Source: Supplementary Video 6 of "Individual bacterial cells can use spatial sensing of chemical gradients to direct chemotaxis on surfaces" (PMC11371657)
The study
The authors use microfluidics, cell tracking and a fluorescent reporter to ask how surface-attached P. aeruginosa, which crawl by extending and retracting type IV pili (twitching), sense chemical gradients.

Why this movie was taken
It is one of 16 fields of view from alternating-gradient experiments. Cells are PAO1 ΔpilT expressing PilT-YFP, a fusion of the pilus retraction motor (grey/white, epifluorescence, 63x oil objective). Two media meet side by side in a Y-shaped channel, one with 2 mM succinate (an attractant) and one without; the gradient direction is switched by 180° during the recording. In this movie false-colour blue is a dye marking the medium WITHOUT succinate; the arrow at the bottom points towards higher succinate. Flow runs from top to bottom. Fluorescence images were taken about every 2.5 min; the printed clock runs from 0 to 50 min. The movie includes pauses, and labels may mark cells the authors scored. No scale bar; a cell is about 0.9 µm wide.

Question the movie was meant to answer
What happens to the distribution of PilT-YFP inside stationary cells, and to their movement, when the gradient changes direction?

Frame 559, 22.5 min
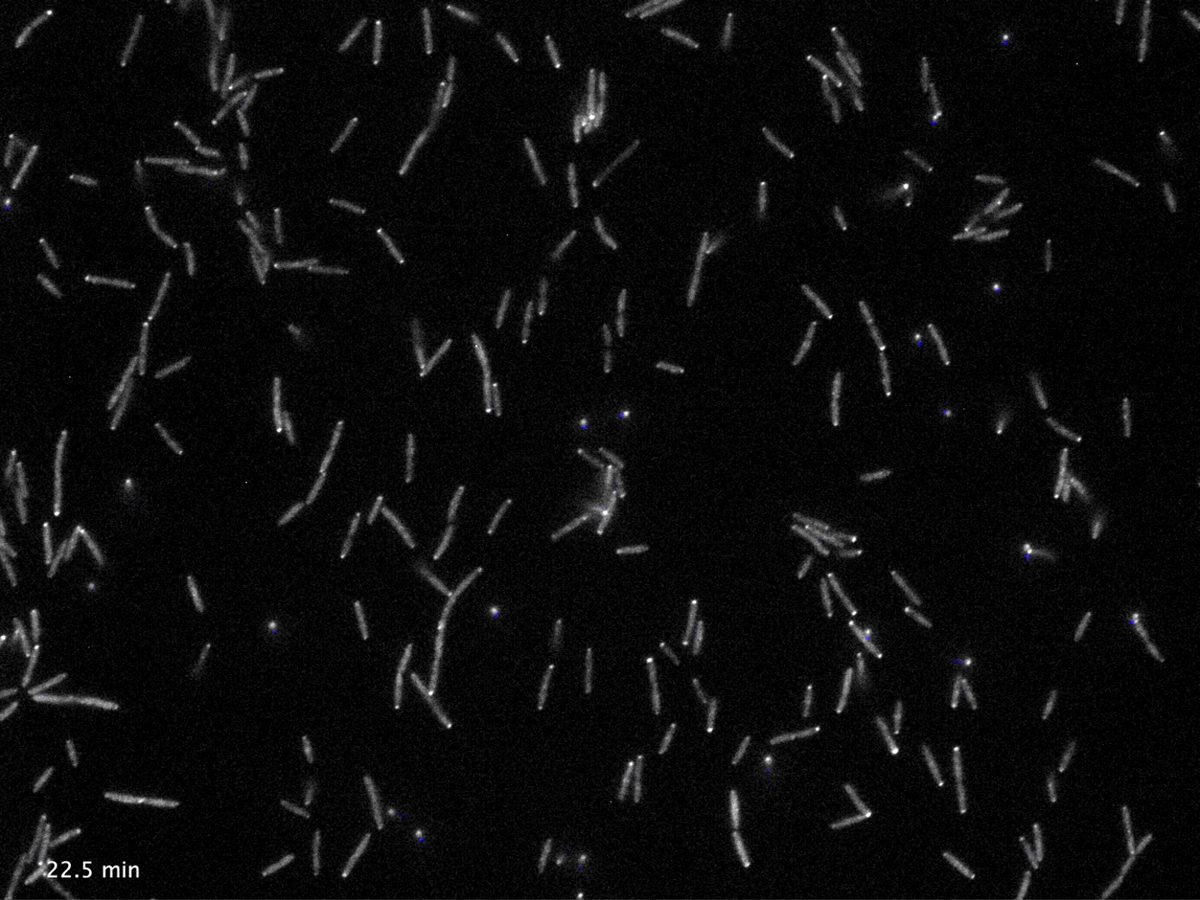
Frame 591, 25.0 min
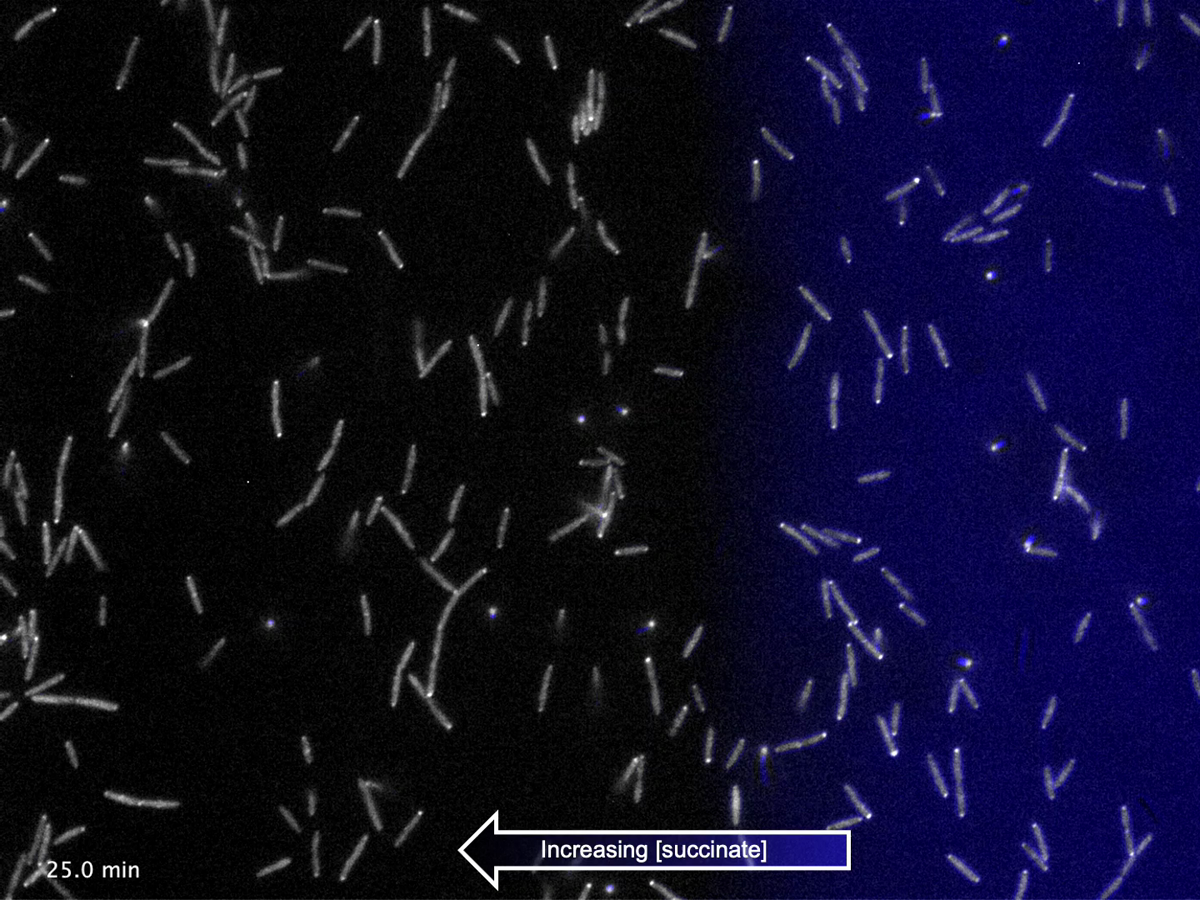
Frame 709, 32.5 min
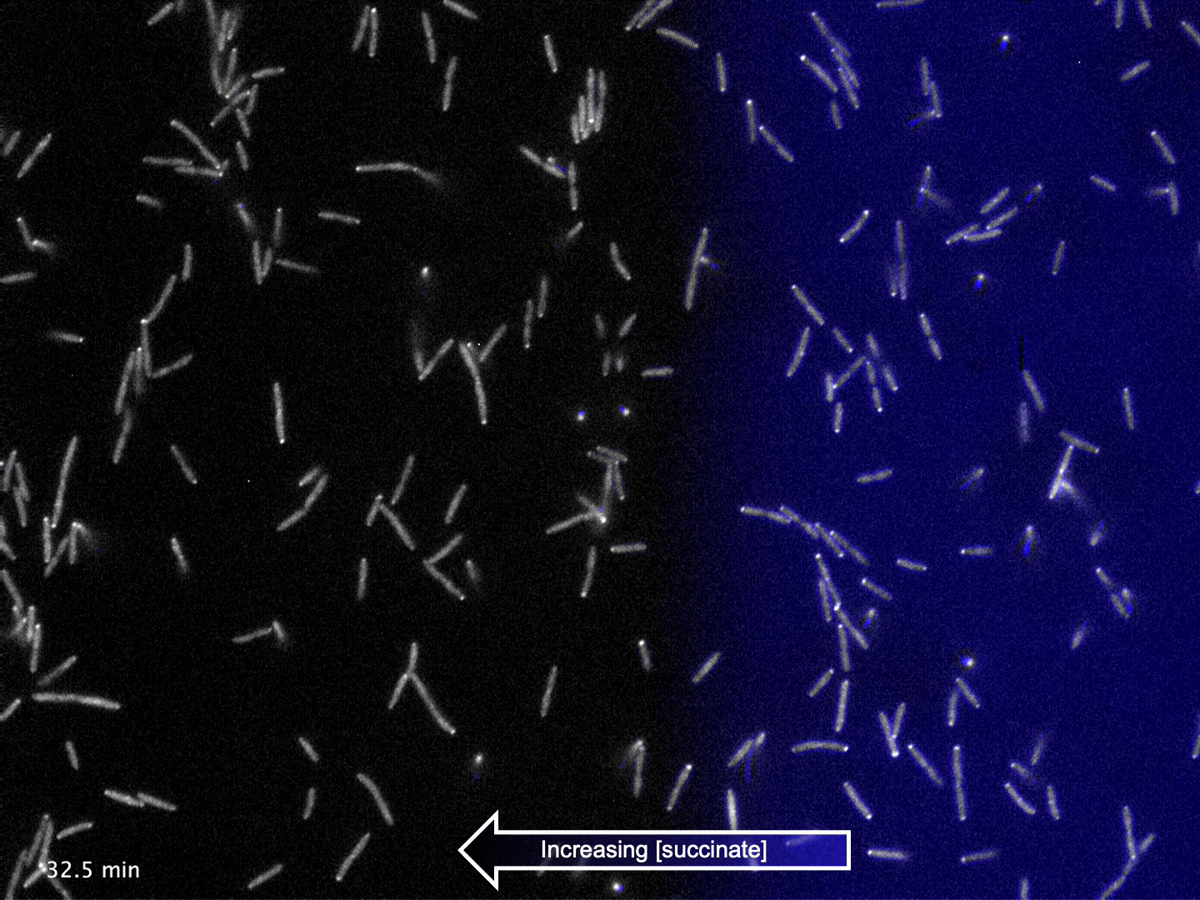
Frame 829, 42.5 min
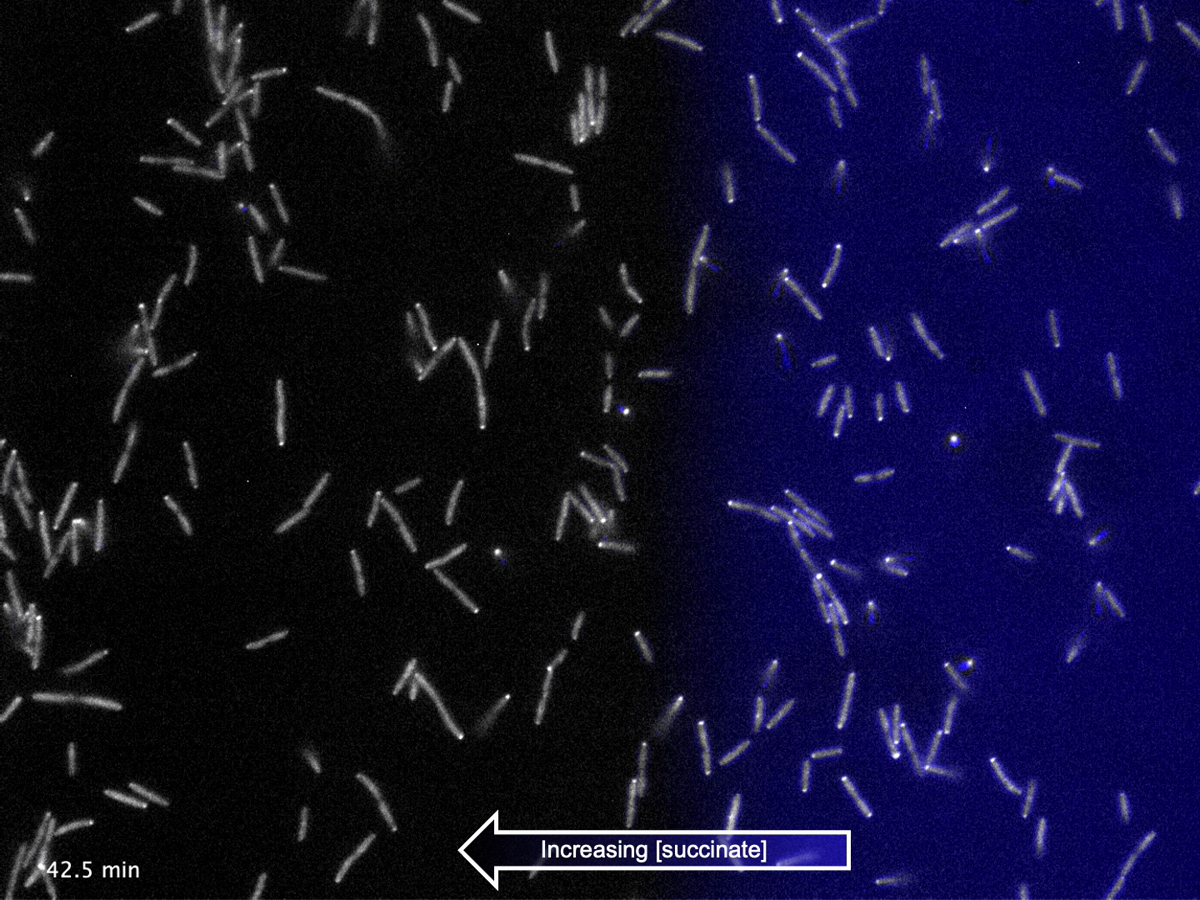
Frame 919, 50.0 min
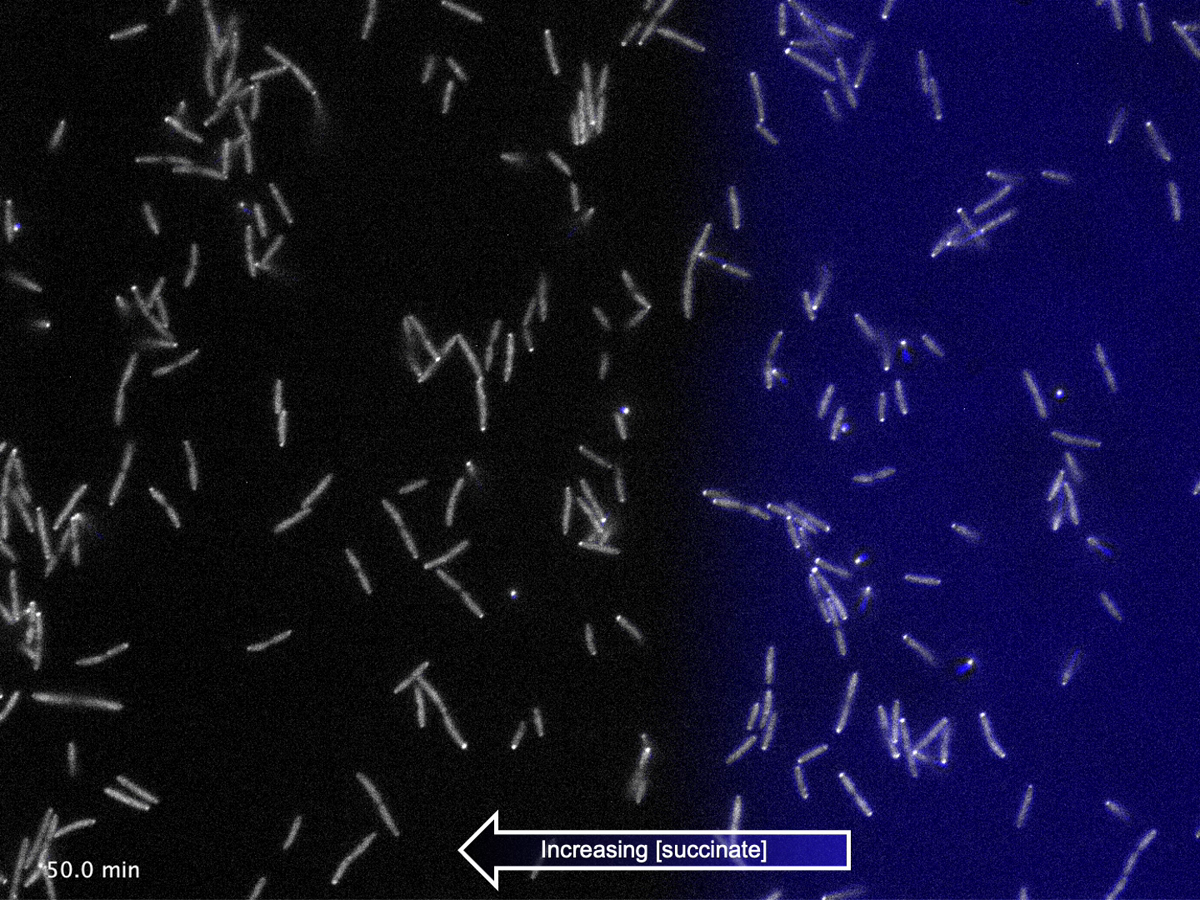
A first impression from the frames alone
Rods converge on one bright PilT hub, and the hub creeps upstream and up-gradient as a unit. Seen: from 25 to 50 min several rods meet at one very bright PilT-YFP spot, with bodies fanned mainly downstream. Individual rods shift or join, but a bright junction can be followed in successive images. It drifts steadily toward succinate and upstream, by roughly one to two cell lengths in total. Inference: poles of neighbouring cells may be pulling on a shared anchor or on each other, so a small group would move as a mechanical unit and pass on a heading. The notes treat bunching only as an obstacle. The brightness could also be several ordinary polar spots overlapping, and the identity of every rod is not certain between images.

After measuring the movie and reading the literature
The moving 'hub' is one bacterium's leading tip
The bright creeping spot where several bacteria seem to meet is the front tip of one bacterium that the authors had already scored; of four neighbours one stays put and the others keep their own timing, so a group moving as one unit is not supported.

The decisive test, 1-5 s imaging with labelled pili, cannot be run here. What follows concerns one spot and four neighbours in one movie.

After the gradient switch a very bright PilT-YFP spot does creep upstream and toward succinate, and rods do lie fanned below it. In 11 of 11 distinct images from 25 to 50 min it can be followed, moving 36 px toward succinate and 54 px upstream, well above image jitter.

The spot is not a shared hub. It is the upper pole of a single rod, whose other pole shares its steps in 7 of 8 moving intervals. The rod lay still at the same place from 10 to 27.5 min, with its upper pole already bright, before the later fan formed. It then set off, upper pole first.

Do the neighbours move with it? One does not: rod L shares 0 of 8 steps while the bright pole slides from its foot to its head. Two partly do, which counts against me: A shares 6 of 8, C's front pole 5 of 8 but its rear pole 3 of 8. The useful control is rod D, which approaches separately from the right and comes close only at the end. It shares 8 of 8. A common heading therefore needs no common anchor. Starts and stops also differ: A leaves while the bright rod is still, and C's rear stops while the bright rod advances. L pivots as the bright rod arrives, so cells probably push each other on contact. A second bright junction in the same stream does not drift.

The pause frame identifies the rod as the authors' cell 10, initially bipolar, 'correct' repolarisation. Figs 3f, 4e and 5a and Extended Data Fig. 8 present this kind of event: PilT gathers at the pole nearer succinate, and such a cell may then depart that way. My own measurement supports increased asymmetry, a pole ratio of 0.98-1.30 before and 1.28-1.71 after, but not lasting loss of the lower spot, which returns to its pre-switch level. Neighbours may contaminate the later values, as the Methods warn.

In three other movies, bright leading poles travel similar distances; the three examples I enlarged show no moving hub. Nearby spots share motion more often than distant ones in 4 of 4 movies, but two spots of one cell confound this.

Seen: one scored cell crawling through a loose queue. Untested: pilus contacts, the force that moves it, and the cause of its later brightening. The nearest known result is the source paper itself; what is left as new is only the crowding, without a mechanism. Interest is low.

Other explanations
1. Shared anchor, group moves as a unit (about 3%). For: A 6 of 8, C front pole 5 of 8. Against: L 0 of 8, C rear pole 3 of 8, different starts and stops, separate D 8 of 8.
2. Weak pairwise coupling or pushing by contact, compatible with the main account (about 25%). For: L's pivot; A and C above; spots 6-25 px apart share over half a mover's step in 21-24% of cases against 4-11% at 120-200 px in 4 of 4 movies. Against: that statistic mixes two spots of one cell and local alignment, near medians are only 0.01-0.10, and D matches B without joining it.
3. Brightness wholly from overlapping poles (about 5%). Against: bright while alone. Overlap may supply part of the later rise.
4. Stage drift (under 1%): a check.
5. Flow contributes to the upstream part (about 30%, compatible). After the switch 36 of 60 right-side movers go upstream and 40 of 60 up-gradient; before it 17 of 40 upstream and 16 of 40 leftward. One cell cannot separate flow, body axis and gradient.

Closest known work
Nearest: PMC11371657 (source, opened): the same cell, scored as event 10 of this movie. Left as new: only the unscored crowding of neighbours round it, for which no mechanism is shown.
PMC10519157 (passages opened): polarised pilus machinery at the leading pole, persistent forward twitching, reversals upon collision; no succinate gradient or travelling hub in those passages.
PMC11868832 (passages opened): pilus-labelled cells meeting others turn or stand upright (120 wild-type collisions); contacts, not a moving hub.
PMC7330051 (passages opened): simulated twitchers show correlated clusters above a critical coverage.
Searches for upstream twitching, rafts and pole-to-pole pulling gave no closer match.

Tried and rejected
Stage drift: rejected. Another spot being the intended hub: the long-lived bright spots in that stream include a static junction and separate poles, none a better fit. Field-wide co-movement test: near exceeds far in 4 of 4 movies, but two spots of one cell confound it, so it is undecided. My earlier reading that B's lower pole lost its spot: too strong, since it returns to its pre-switch level. Three automatic tracks lost their targets in a check (one start shifted off the spot, two fell to background) and are discarded; D was re-tracked by hand-seeded maxima. L's profile measure fails at 45-50 min.

